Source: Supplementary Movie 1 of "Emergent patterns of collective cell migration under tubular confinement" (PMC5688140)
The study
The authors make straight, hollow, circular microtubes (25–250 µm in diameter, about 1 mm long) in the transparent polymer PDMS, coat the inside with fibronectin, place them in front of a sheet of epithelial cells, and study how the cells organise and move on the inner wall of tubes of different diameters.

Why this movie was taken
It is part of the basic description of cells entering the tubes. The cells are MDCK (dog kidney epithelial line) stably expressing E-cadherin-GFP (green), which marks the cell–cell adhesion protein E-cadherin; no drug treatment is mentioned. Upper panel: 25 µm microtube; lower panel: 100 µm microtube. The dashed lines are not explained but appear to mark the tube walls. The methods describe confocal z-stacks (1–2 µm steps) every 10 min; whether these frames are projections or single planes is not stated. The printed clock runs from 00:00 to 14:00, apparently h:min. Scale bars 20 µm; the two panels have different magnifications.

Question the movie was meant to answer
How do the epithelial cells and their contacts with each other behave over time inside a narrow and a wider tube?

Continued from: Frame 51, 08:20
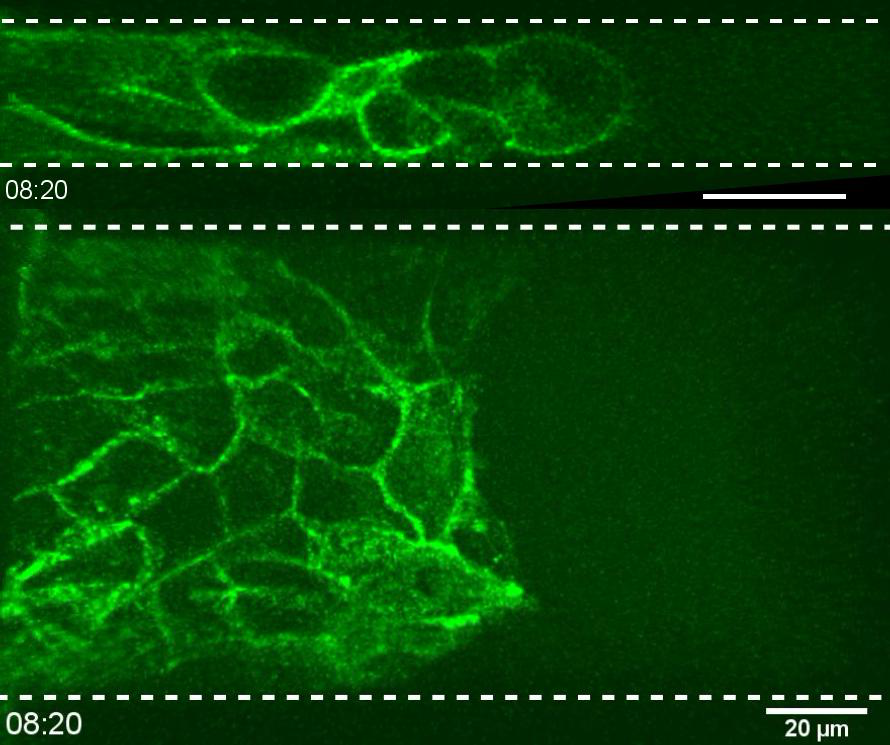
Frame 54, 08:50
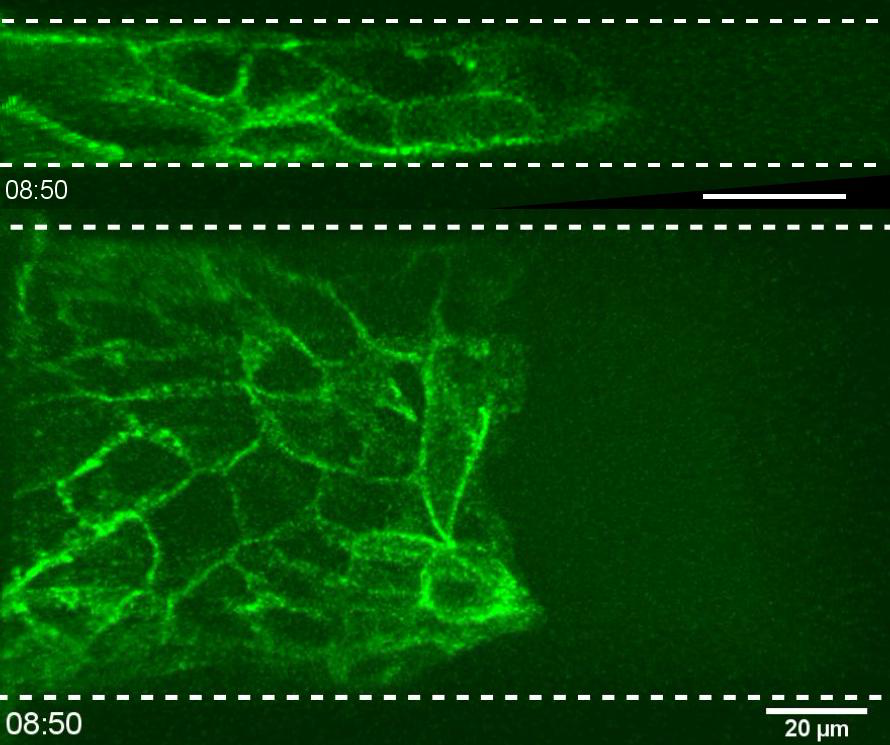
In the narrow tube, the rounded follower probably completes division inside the train. Its 19 µm oval becomes indented by 08:30, and from 08:40 a new E-cadherin border separates two outlines about 10 µm across; an intruding neighbour remains possible without a chromatin marker. Ahead, a border crosses the small follower by 08:30, and the wedging outline beside it lengthens to about 20 µm under the leader. That could be another division or a changed overlap. The leader tapers along one wall without net advance, so rearrangement and probably cell addition do not yet become forward movement.

In the wider tube, the followers close up behind the gap-filling cell. Its rear junction straightens and advances 5–9 µm, its bright front border only about 3 µm, narrowing the cell and joining both at one vertex, while diffusely labelled membrane, probably a lamellipodium, spreads 9–10 µm past the front border's open end. Within the central leader's outline, a ring about 18 µm long emerges from 08:40; the leader may be rounding, or a smaller cell is now resolved. Its tip gains about 2–3 µm.

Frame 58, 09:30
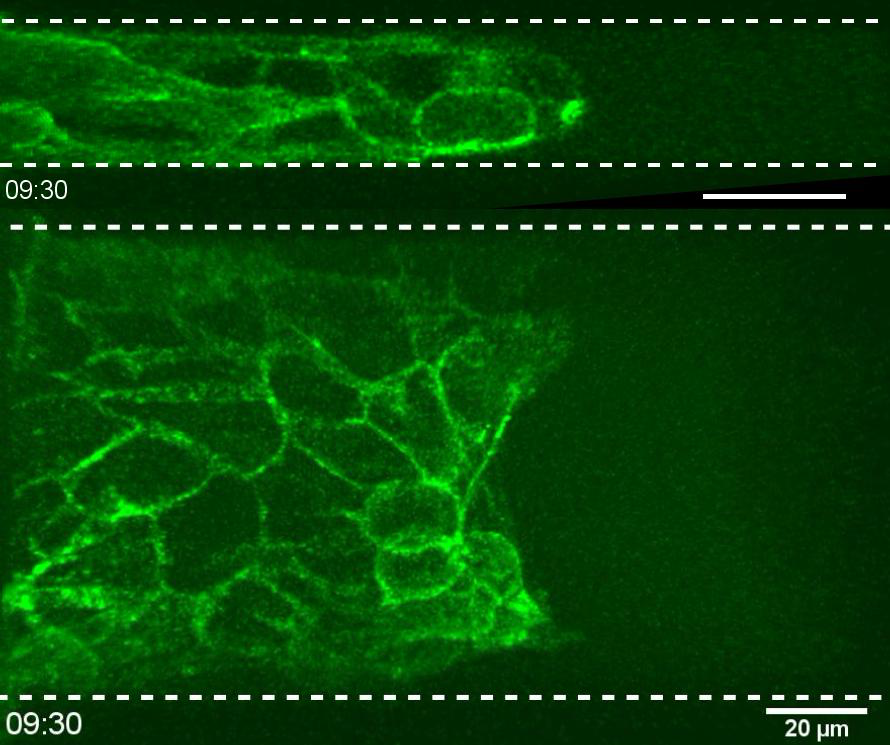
In the wider tube, the gap-filling cell now leads the advance while followers push up behind it. Its lamellipodium gains about 8 µm and draws into a pointed lobe, and the E-cadherin-rich border along its front and flank lengthens from roughly 28 to 32 µm as the outer end moves forward around a nearly fixed vertex, suggesting stretching of that edge. Its rear junction blurs by 09:20, then reappears slanted, about 8 µm farther forward near its lower end, so the cell tapers toward the vertex without losing contact. Behind the central leader, a flattened outline becomes two compact cells sharing a border by 09:10; division or squeezed neighbours emerging are both possible. The ring inside the central leader does not persist: from 09:00 new E-cadherin borders cross that area, leaving several smaller outlines by 09:30, so division or overlapping cells are more likely than one leader simply rounding. The leader's tip gains about 3–4 µm.

In the narrow tube, the leader holds position until 09:10, then recoils about 6 µm. The wedging cell beneath it first slides forward, then back about 3 µm, closing into an oval, so the two are probably mechanically coupled. E-cadherin brightens at the leader's retracted tip, where no partner is visible, perhaps in folded membrane or vesicles rather than a junction.

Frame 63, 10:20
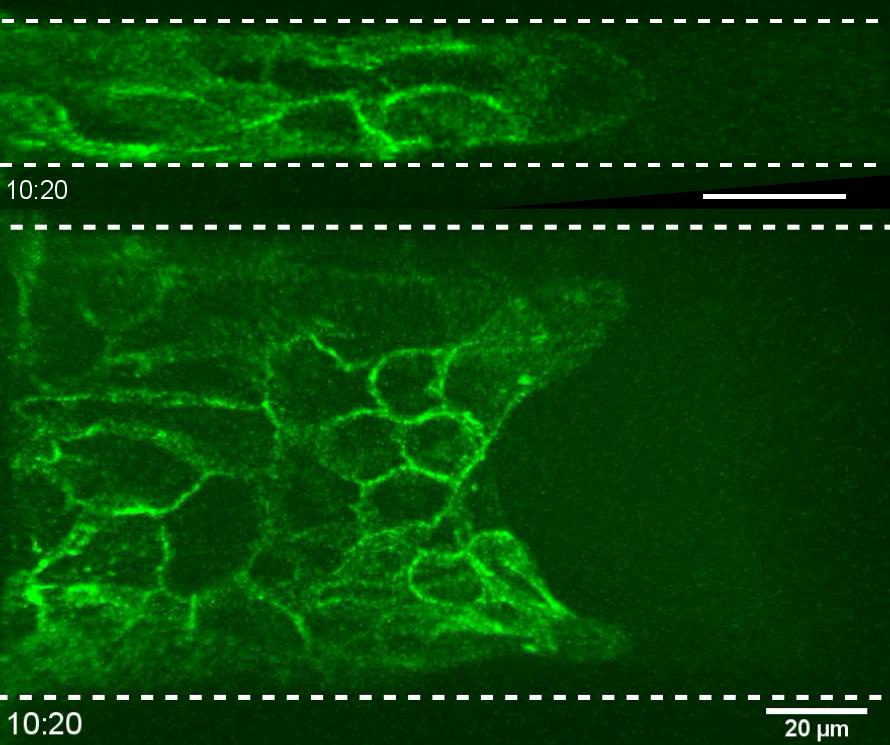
In the wider tube, a cell just behind the gap-filling leader very probably divides while the sheet keeps advancing. Its triangular outline rounds to a ring about 17 µm across by 09:40–09:50; by 10:00 two smaller outlines lie there, and by 10:20 both, about 12–15 µm across, are bordered by E-cadherin and fitted among their neighbours. Mitotic rounding and cytokinesis with adhesion retained fit this order. The compact pair beside the central leader also subdivides and flattens, but overlap prevents a firm division call. The gap-filling leader and the central leader each push lamellipodia about 10–13 µm forward while the membrane between them does not advance, deepening the concave edge. The bright border along the gap-filling leader's flank, which faces empty wall for most of its length, curves smoothly, probably under tension.

In the narrow tube, the leader recovers from its recoil: the bright tip patch disperses by 09:50 and a broad, rounded, faint front advances about 8 µm. Membrane stored in the retracted tip may have been reused. The wedging follower's front outline fades without comparable advance, so the leader mainly spreads ahead rather than pulling its train.

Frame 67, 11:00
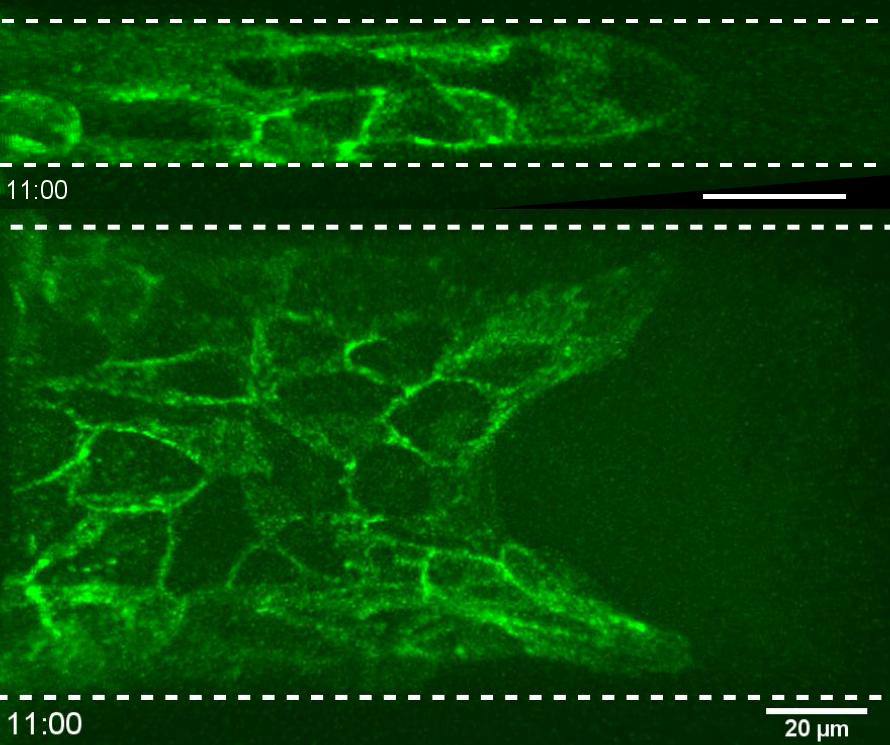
In the wider tube, the two leaders draw the sheet into two prongs. The central leader tapers and gains about 12 µm and the gap-filling leader about 9 µm, while the concave edge between them hardly moves. The cells just behind, including the probable daughters from the last division, do not stay compact: one lengthens from about 14 to 24 µm by 10:40, and its neighbour becomes angular and reaches a similar length by 11:00, slanting toward the gap-filling leader. Post-mitotic respreading and pulling through junctions could both contribute. The sharp junction along the concave edge broadens into a diffuse band, probably as the contact tilts or is remodelled. Small outlines within the central leader also elongate, without tearing.

In the narrow tube, the leader advances another 7–8 µm, while the wedging follower stays put. The E-cadherin contact at the follower's rear swings from one slant through upright to the opposite slant yet remains bright, suggesting that neighbours shear past each other without losing adhesion. Farther back, a follower shows a rounded outline; mitotic entry is possible but unproven.

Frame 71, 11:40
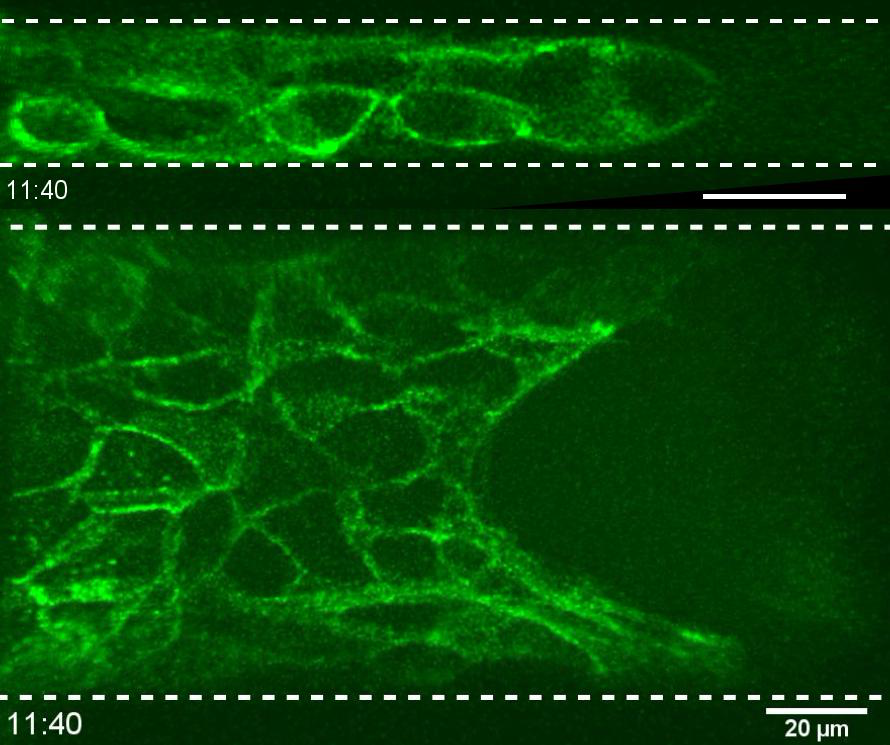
In the wider tube, the two leaders behave differently. The central leader gains about 10 µm, and a continuous junctional band tens of micrometres long straightens along its rear and flank, probably under axial tension. The gap-filling leader's broad, diffuse label gathers into two bright strands meeting at a point, with only a faint lamella ahead; it may be tapering under tension or spreading around the wall out of focus. The concave edge stays nearly still and becomes a smooth arc. Behind it, the ragged junction between the last probable daughters breaks into segments by 11:20 and re-forms in a new position, as the lower cell rounds out to about 24 µm. Contacts are therefore exchanged without opening the sheet.

In the narrow tube, the leader gains only 2–3 µm. The bright contact behind the wedging follower opens into two borders meeting near one vertex, consistent with shrinkage of that junction or changed overlap, while a bright spot persists toward the leader. The rounded rear follower stays one outline and shows no furrow, so mitosis remains unproven.

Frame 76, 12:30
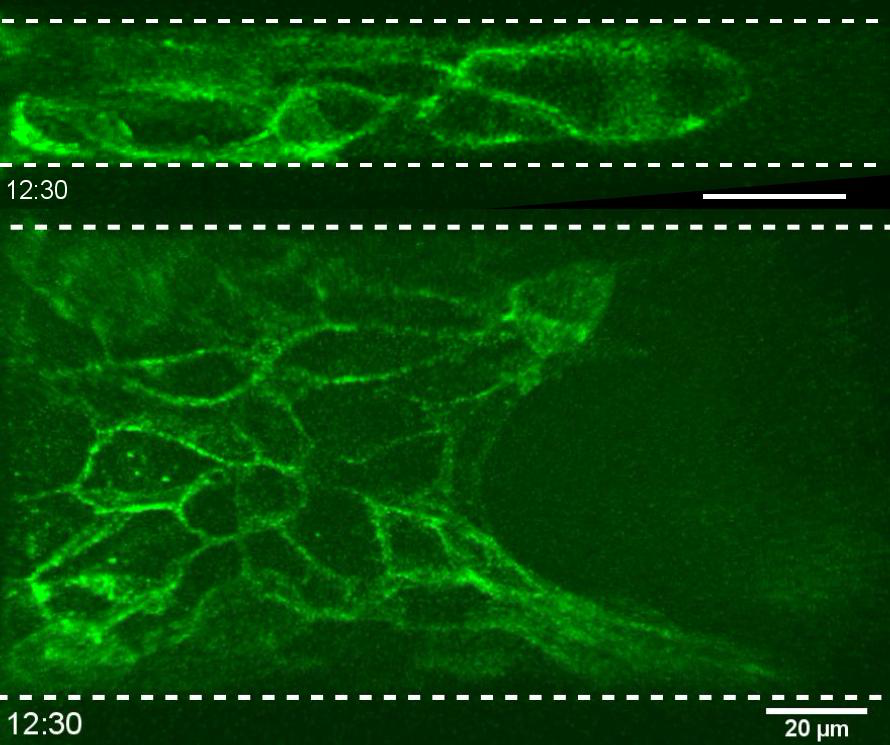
In the wider tube, the two leaders diverge. The gap-filling leader keeps a faint lamella along the wall until 12:20, supporting the spreading reading, then its front pulls back roughly 15 µm within ten minutes. It leaves a blunt, fully outlined body about 20 µm long, with granular E-cadherin-GFP and a faint thin strand still reaching forward from beside it. Sudden loss of adhesion followed by contraction would fold membrane this way, but so would a leader rounding to divide, which in other cells leaves retraction fibres on the substrate (PMC7614879). The central leader instead gains about 7 µm, and its junctional bands draw together into a tapered bundle, probably under axial tension. The concave edge holds, so the sheet tolerates this withdrawal.

Several rows back, another cell probably divides in place: it rounds by 12:00–12:10, and at 12:20 a bright border crosses its middle, leaving two outlines about 12 µm across, still fitted among neighbours.

In the narrow tube, the leader gains 4–5 µm and the wedging follower's rear moves about as far. Their contact extends into a straight, slanting junction about 17 µm long, suggesting fuller adhesion and coupled advance. The rounded rear follower flattens without a clear dividing border, weakening the mitosis reading.

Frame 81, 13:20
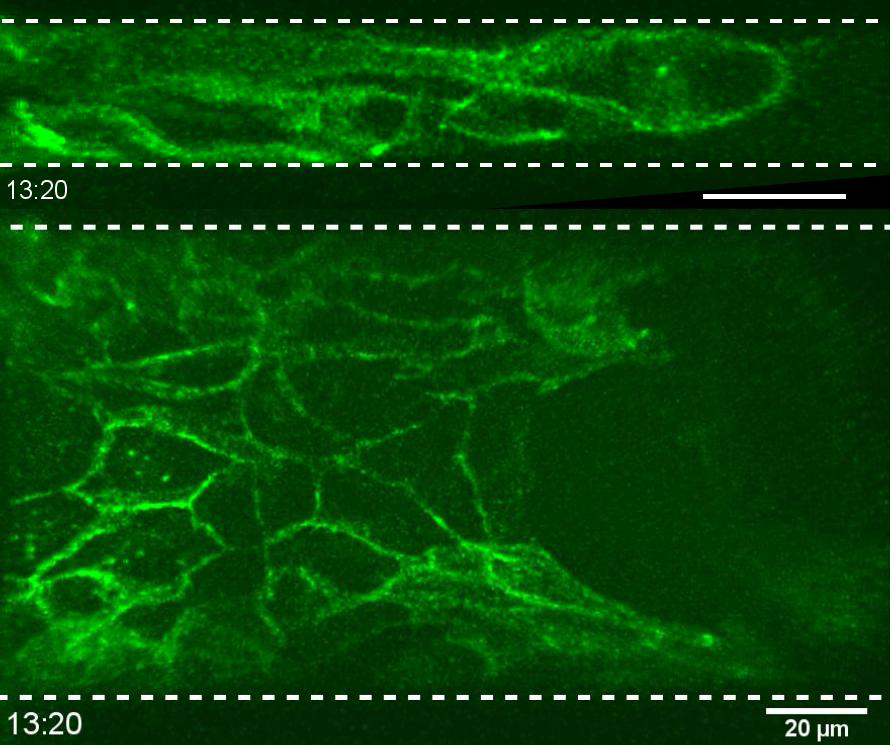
In the wider tube, the gap-filling leader probably divides at the tip of its prong. By 12:50 it is a smooth sphere about 18 µm across, with thin faint strands left on the wall ahead, as retraction fibres are left in mitosis. At 13:00 a compact outline and a fainter dome lie side by side where the sphere was, and by 13:20 this pair has respread, with a new tip about 10 µm farther on. Rounding, cytokinesis and respreading fit this 50-minute order better than a simple collapse and regrowth, though no chromatin is seen. Meanwhile the sheet begins to fill the edge between its prongs: the faint free edge advances about 8–9 µm, and the junction just behind it moves forward and lengthens from roughly 13 to 27 µm as it sharpens. The central leader's faint tip holds its place within a few micrometres; only a bright spot near it fades, while another brightens farther back and junctions at the base of the bundle advance, so followers catch up. Farther back, the last probable daughters become angular and fit among neighbours, supporting division with reintegration.

In the narrow tube, the leader's rounded rim gains about 5–6 µm, and from 12:40 a faint protrusion reaches several micrometres beyond it along one wall. The wedging follower's rear gains only about 2–4 µm. Their contact lengthens and tilts toward the tube axis, consistent with sliding under load, and the crossing point behind the leader becomes a diffuse E-cadherin band, perhaps a remodelled or tilted contact.

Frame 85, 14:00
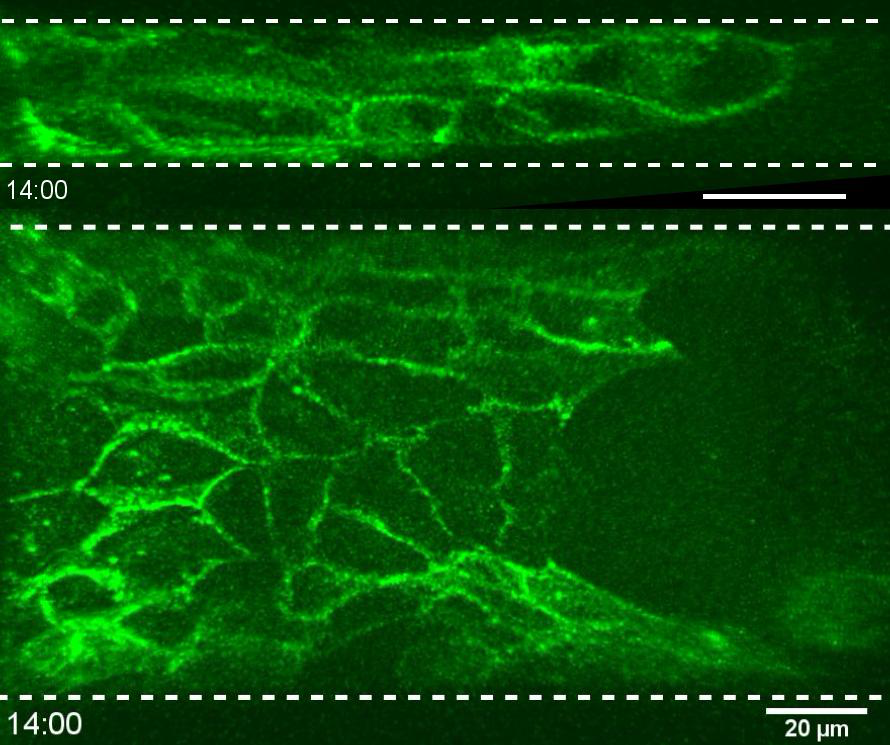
In the wider tube, the sheet keeps filling the edge between its prongs while its contacts join up. The faint free edge gains about 8 µm and the junction behind it follows by roughly 4–7 µm, becoming segmented by 14:00, consistent with remodelling under load. The whole panel is displayed about a third brighter in the last frame, so brightness there does not mean more E-cadherin. Behind the gap-filling leader, separate E-cadherin segments connect from 13:40 into a continuous band reaching from the followers to the front, probably carrying tension along the axis. From 13:30 the respreading prong resolves into adjoining cells separated by two nearly parallel junctions, each approaching 30 µm long, with a concave free edge between their tips. One lies where the sphere's two parts met, as expected for a new junction between daughters. The prong's tip gains about 5 µm, whereas the central leader hardly moves.

In the narrow tube, the leader holds position, its thin protrusion still reaching ahead along the wall, while its train closes up. The compact follower becomes a complete oval and moves 5–6 µm forward, the wedging cell shifts forward too, and E-cadherin gathers into a granular patch behind the leader. Followers therefore crawl or are pulled forward as the junctions remodel.

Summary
MDCK cells crawl along the fibronectin-coated wall while E-cadherin junctions, coupled to actomyosin, hold neighbours together and pass forces between them. In the 25 µm tube, one leader headed a short train and its front advanced about 50 µm in 14 h, in bursts. It apparently lost its strong contact with the followers around 03:20. A follower then reached it, and a bright E-cadherin contact grew between them from 04:50 to 05:20. The leader later recoiled (05:50, 07:50, 09:30) and recovered, while followers slid alongside it and remodelled their contacts.

In the 100 µm tube, a sheet several cells abreast stayed connected throughout. Its front was uneven: one flank withdrew about 13 µm around 01:10 and recovered, and two leaders formed prongs around a concave edge by 11:00. That edge stood still from about 09:50 to 12:40 while the prongs advanced, then followers filled it by 14:00. One prong withdrew about 15 µm at 12:30, rounded into a sphere, and respread from 13:00 as two adjoining outlines, probably a dividing leader. The prongs gained roughly 60–85 µm and the concave edge less. Cells probably also divided at the front (03:50–04:00) and behind it (07:10–07:30, 09:40–10:20, 12:00–12:20), and kept or quickly regained E-cadherin borders.

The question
The movie answers this partly. In the wider tube, cells advance as a cohesive sheet, exchanging and stretching junctions without visible tearing (00:00, 05:50, 11:00, 14:00). In the narrow tube, cells advance in a short train with few neighbours; a front contact can apparently be lost and rebuilt (03:20–05:20), after which contacts persist while cells slide past each other (07:50–14:00). Contacts therefore stay dynamic in both tubes, but the narrow train seems to depend on fewer of them.

With one tube of each size, the movie cannot establish that diameter causes these differences or give reliable speeds. Tension is inferred from shape, contacts elsewhere on the wall may be out of view, and the brighter last wide-tube frame is a display change.

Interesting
First, the narrow-tube leader apparently separates and is then rejoined by a follower's process, after which it recoils. Single-file trains may repair breaks through follower protrusions. Confidence is moderate, because an out-of-focus link may have remained. Full-circumference imaging with a membrane marker, and cutting the new contact by laser, would test continuity and load.

Second, E-cadherin collects in a straight or concave band where the wide front faces empty wall (07:10–08:00), and a protrusion bursts out where that band breaks (08:10). Later the edge between the prongs stands still for about three hours. On flat substrates, concave MDCK edges assemble contractile actin cables while convex ones crawl (PMC10482382), so a cable may limit advance here. The shapes are clear, but the cable is a guess. Imaging F-actin and myosin, ablating the edge, or inhibiting ROCK would test it.

Third, probable divisions occur within moving groups and even in leaders, and daughters spread and reintegrate without opening the wide sheet. A leader's division would pause its prong. Confidence is fairly high for 07:10–07:30 and 09:40–10:20, and moderate for the leaders at 04:00 and 13:00. The study's histone-labelled movie of another 100 µm tube shows chromosomes separating at the migrating front, so such divisions do happen there. Imaging both markers together would confirm these events, and blocking the cell cycle would show whether advance depends on division.

